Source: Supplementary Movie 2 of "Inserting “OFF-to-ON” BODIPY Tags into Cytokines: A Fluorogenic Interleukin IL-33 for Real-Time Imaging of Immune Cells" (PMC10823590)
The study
The authors attach small BODIPY dyes at a chosen site in the cytokine interleukin-33 (IL-33), and test the labelled proteins for binding to the receptor ST2, signalling and live-cell imaging.

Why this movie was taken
It is the receptor-blocking condition, to compare with Supplementary Movie 1 (no blocker). HEK-Blue reporter cells transfected to express ST2 were pre-incubated for 1 h with HpBARI (1 µg/mL), a parasite protein that binds ST2, and imaged with IL-33(6). Green is IL-33(6), whose dye is designed to be dim in water and brighter in hydrophobic surroundings; red is DRAQ5, a nuclear stain. Single-panel time-lapse confocal microscopy, without washing; lasers 488 nm (green) and 561 nm (red). 258 frames; the frame interval, total duration and exact moment of IL-33(6) addition are not stated. The related figure panel has an 8 µm scale bar; none is visible in the frames checked.

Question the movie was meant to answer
When ST2 is pre-treated with HpBARI, does green signal appear in or on the cells over time, and if so where and when?

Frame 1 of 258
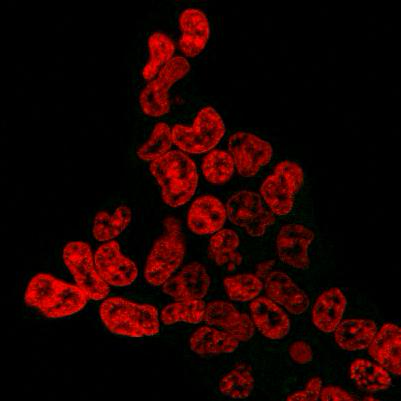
These HEK-Blue cells, a human embryonic kidney line transfected to carry the receptor ST2, stand in for the immune cells that normally sense IL-33. Damaged barrier cells release IL-33 as an alarm signal. In known ST2 biology, the cytokine binds ST2 at the cell surface, the pair recruits the co-receptor IL-1RAcP, and MyD88 then signals to NF-κB; bound receptor can also be internalised. Here the parasite protein HpBARI has had an hour to occupy ST2, so the experiment asks whether IL-33(6) can still reach the cells. Its BODIPY should brighten wherever it enters a hydrophobic setting, such as a protein interface or membrane, so signal need not mean ST2 binding alone.

At the start, the cells sit in a crowded, adherent cluster. DRAQ5 fills their nuclei and leaves dark holes that are probably nucleoli, where DNA is sparse. Many nuclei are bent or lobed, and one near the cluster's centre has small DNA-containing bodies beside it, possibly micronuclei or fragmentation, both plausible in this genetically unstable line. The IL-33(6) channel holds only a trace haze over the cell bodies, strongest along the right flank, plus one small brighter patch beside the nuclei at the bottom edge. This is probably mostly the cells' own fluorescence, because unblocked cells in the companion movie carry a similar faint haze before they light up. With no filled cytoplasm or outlined membrane, the scene fits blocked receptor, but equally cytokine not yet added or not yet bound.

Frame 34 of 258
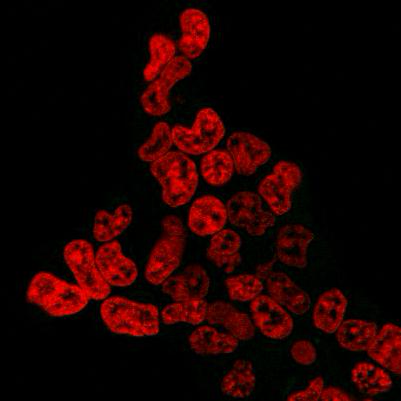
The cells still show no IL-33(6) response; the haze over their bodies instead fades by about a fifth, most quickly at first. Bleaching of the cells' own fluorescence probably explains this, since cytokine entering hydrophobic surroundings should make the cells brighter. In the unblocked companion movie, IL-33(6) signal begins to spread through the whole cytoplasm near frame 23 and is several times its starting level by frame 34. HpBARI occupying ST2 would explain the difference, but frame timing and the moment of cytokine addition may not match between the movies, so the silence does not yet demonstrate blockade.

The cells hold their places, and no nucleus condenses into mitotic chromosomes or collapses as in apoptosis. In the cell near the cluster's centre, the small DNA bodies now look like a continuous lobed mass against the main nucleus. This weakens my earlier suggestion of micronuclei or fragmentation; they are more likely lobes of that nucleus, or part of an overlapping one. The small round DRAQ5 profile near the cluster's lower edge widens by about a fifth in area, so nuclei are probably shifting a little through the optical section, by cell movement or focus drift.

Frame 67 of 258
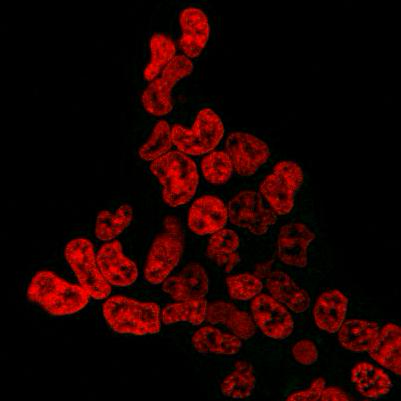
The cells remain unresponsive: about a quarter of the way through the recording, the faint haze over the cell bodies has almost stopped fading, and no cytoplasm, membrane or vesicle has lit up. The small patch beside the bottom-edge nuclei is unchanged since the start, so it is not a response either; it may be an autofluorescent granule or debris. Continued darkness is what HpBARI-occupied ST2 should produce, because cytokine left in the aqueous medium keeps its BODIPY dim. Unblocked cells in the companion movie are already near their full cytoplasmic signal by this frame number. That strengthens the case for blockade, though with the time of addition unknown, these cells could still not have met the cytokine.

The cells otherwise look stable, with no mitosis, nuclear collapse or detachment. Their nuclei keep their lobed outlines and nucleolus-like gaps, shifting only slightly. The gap in one nucleus of the upper chain becomes less distinct, probably because it moved relative to the optical section rather than because the nucleolus changed. So the lack of signal has no obvious explanation in dying or departing cells.

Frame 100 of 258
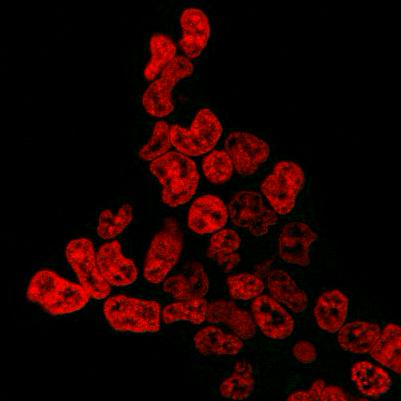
The cells still show no IL-33(6) response nearly two-fifths of the way through the recording: the cytokine gives the same faint haze between nuclei, with no lit surface or vesicles. No slow build-up is visible either, so BODIPY-labelled cytokine is not detectably accumulating in membranes or endosomes. HpBARI holding ST2 closed would explain this, and the longer silence makes slow binding a somewhat weaker alternative. Without the addition time or a signal from unblocked cells in this field, it cannot be credited to blockade alone.

The cells remain attached, and their interphase nuclei keep their shapes and nucleolus-like gaps. The small, smooth DRAQ5 profile near the lower edge, which had widened earlier, now narrows slightly while neighbouring nuclei barely change. It is probably the cap of a nucleus cut near its top or bottom, where a small vertical shift alters the slice, rather than a nucleus condensing.

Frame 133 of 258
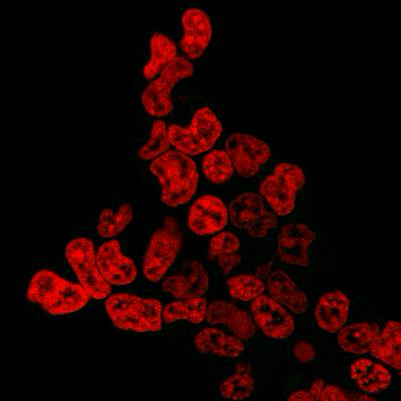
The cells pass the halfway point of the recording without a visible IL-33(6) response. The cytokine leaves only the same weak haze between nuclei, and no cell gains a lit rim or internal spots at any point in this interval, so there is no brief burst of binding or uptake either. HpBARI still masking ST2 would produce this. It would also mean little cytokine is sticking to membranes independently of the receptor, provided the cytokine is present, which the cells alone cannot show.

The cells stay attached and in interphase. In the lobed nucleus near the cluster's centre, the lower lobes gradually merge into a smoother, single lobe against the main body, while the upper part barely changes. This further favours a folded or overlapping nucleus over fragmentation, because breaking DNA should separate or condense. Slow nuclear turning or a small shift in the optical section probably accounts for it.

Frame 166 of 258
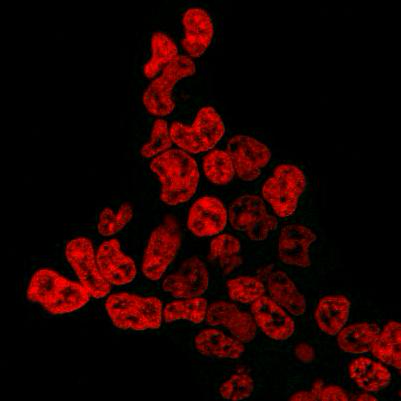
The cells still show no IL-33(6) response almost two-thirds of the way through the recording: the haze over their bodies stays at trace level, and no cytoplasm, rim or vesicle brightens at any point in this interval. If the cytokine is present, ST2 must be staying occupied. This need not mean that each HpBARI molecule stays bound: its measured off-rate from mouse ST2 corresponds to a half-life of about ten minutes (PMC7234810), and because the cells were not washed, free HpBARI probably remains to rebind. As before, this silence cannot by itself separate durable blockade from absent cytokine.

The nuclei stay in interphase and the cells remain attached, but they rearrange slightly: several right-flank nuclei creep toward the cluster's lower edge while some on the left arm drift slightly the other way. The small smooth DRAQ5 profile near the lower edge narrows further, while the lower lobe of the central folded nucleus and the small lobe above a nucleus at the bottom edge both fade. Because these weak profiles fade together while larger nuclei keep their chromatin pattern, a slight shared shift in the optical section is more likely than condensation or DNA loss in several cells at once.

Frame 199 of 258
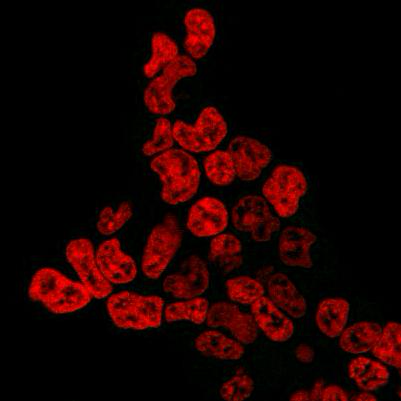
The cells still show no IL-33(6) response more than three-quarters of the way through the recording: the haze over their bodies neither strengthens nor fills any cytoplasm. Sharp nuclear edges and nucleolus-like gaps show that the optical section still passes through the cell bodies, so a cytoplasmic signal like that of the unblocked companion cells should be visible. Loss of focus is therefore a poor explanation for the silence. The small patch beside the bottom-edge nuclei has sunk into the haze during this interval, by bleaching or by leaving the optical section, so it was not cytokine accumulating. Blocked ST2 remains consistent with all this, but absent cytokine is not excluded.

The cells remain attached and their nuclei stay in interphase. Some nuclei, especially in the upper chain, shift slightly while the round central nucleus hardly moves, which probably reflects small cell movements on top of any drift. DRAQ5 enters living and dead cells alike, so the cells' apparent health rests on their steady nuclear shape and attachment, not on the staining itself.

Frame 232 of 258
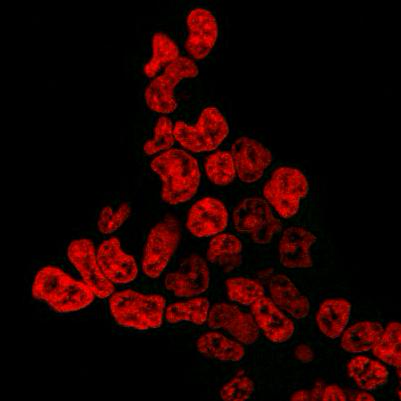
The cells still show no IL-33(6) response at nine-tenths of the recording: the haze stays at trace level, and no cell, at the exposed edge or inside the cluster, fills with signal. Edge cells meet the medium most directly, so if poor penetration between packed cells were the only obstacle, they should have lit first. In the unblocked companion movie they do: signal near the cluster's edge reaches half its rise roughly 17 frames before signal deep inside. The slightly stronger haze over the right flank does not count as such a response, because it was there from the start and has not grown. That leaves HpBARI-blocked ST2 or absent cytokine as the main explanations.

The cells are still alive enough to move slightly, or are at least being pulled by their neighbours. The outermost nucleus at the left edge creeps inward by roughly a twentieth of its length, the top nucleus shifts a little sideways, and the round central nucleus stays almost still. Uniform stage drift would move all of them alike, so small cell-body movements or tension through cell contacts probably contribute. No nucleus enters mitosis or collapses.

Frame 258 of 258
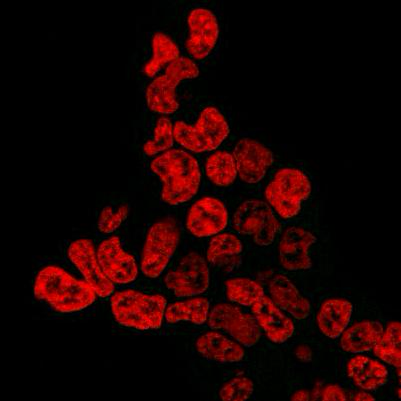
The cells finish the recording without a visible IL-33(6) response: the haze over their bodies ends about a quarter to a third below its starting level, and no cytoplasm, surface or vesicle lights up. This is what HpBARI-occupied ST2 predicts. The unblocked cells of the companion movie supply the contrast: their cytoplasm brightens more than tenfold, diffusely and without obvious rims or vesicles. If cytokine and imaging conditions were matched, which neither movie states, blockade is the simplest reading, and little IL-33(6) enters these cells by receptor-independent routes. This movie alone still cannot show that cytokine was present. Nor does darkness report NF-κB signalling, which neither dye measures.

The cells end attached and in interphase, with no mitosis or nuclear collapse seen in the sampled frames. The outermost left nucleus still creeps inward, but nuclei on the right flank shift slightly outward in the same direction, while the round central nucleus stays put. This argues against the whole cluster contracting and favours small local movements. The small smooth profile near the lower edge shrinks again, still consistent with a nuclear cap leaving the optical section.

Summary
In known ST2 biology, IL-33 binds ST2 on the cell surface, recruits IL-1RAcP and signals through MyD88 to NF-κB. Here HpBARI was given an hour to occupy ST2 on the HEK-Blue cells, and IL-33(6) should brighten only where its BODIPY enters hydrophobic surroundings. The cells showed no visible IL-33(6) response. The trace haze over the cell bodies faded by about a fifth by frame 34 and by a quarter to a third by frame 258, probably as the cells' own fluorescence bleached. One small brighter patch beside the bottom-edge nuclei was present from frame 1 and sank into the haze by about frame 183. No cell filled with signal or gained a lit rim or vesicles. Blocked receptor would produce this, with unbound cytokine staying dim in the medium.

The cells stayed attached, and no mitosis or nuclear collapse appeared in the sampled frames. Nuclei moved unevenly: those on the left arm crept inward, mostly after frame 199, while right-flank nuclei shifted toward the lower edge. Some weak DRAQ5 profiles, including the small smooth one near the lower edge, shrank by frames 199–258, probably because they left the optical section. Frame interval is unstated, so real times are unknown.

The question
No green signal above the initial trace appears in or on the cells at any time; the haze only declines. In the companion movie, taken as the unblocked condition, signal begins near frame 23, reaches half its rise around frames 45–60 and levels off by about frame 90, more than ten times its start. It fills the cytoplasm diffusely, edge cells first. The same measure therefore finds a response when there is one, and equally dark edge and interior cells here argue against poor penetration. Sharp nuclei through frame 258 make lost focus a poor explanation. Blockade is the simplest reading if cytokine, timing, ST2 level and detector settings were matched, but the movies do not state these. One biological caution concerns species: HpBARI binds mouse ST2 with sub-nanomolar affinity but human ST2 far more weakly, whereas its relative HpBARI_Hom2 binds human ST2 strongly (PMC7234810), so the species of the transfected ST2 and the form of HpBARI matter. Signal below detection, and NF-κB activity, cannot be judged here.

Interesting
1. Nuclei move by different amounts and in different directions: the outermost left nucleus travels about a sixth of its length inward, right-flank nuclei shift less and toward the lower edge, and the round central nucleus barely moves. Neither stage drift nor rotation of the whole cluster fits this well. It could reflect local traction or pulling through cell contacts. I am fairly sure of the uneven movement, unsure of the cause. Tracking nuclei against fixed beads, with and without a myosin inhibitor, would test it.

2. Many nuclei are bent or lobed, and some outlines change: the small nucleus beside the V-shaped one narrows and becomes notched by frame 258. Crowding or cytoskeletal force may fold the envelope. The shapes are clear; true remodelling is uncertain because a focal shift could mimic it. Z-stacks with a lamin marker would separate these.

3. No nucleus is seen dividing. The recording may be too short, or DRAQ5 may contribute: another live-cell DNA dye, SiR-Hoechst, causes DNA damage responses and G2 arrest (PMC5962532), though that need not hold for DRAQ5. The observation is fairly secure for sampled frames, the explanation weak. Longer imaging of histone-tagged cells with and without DRAQ5 would test it.

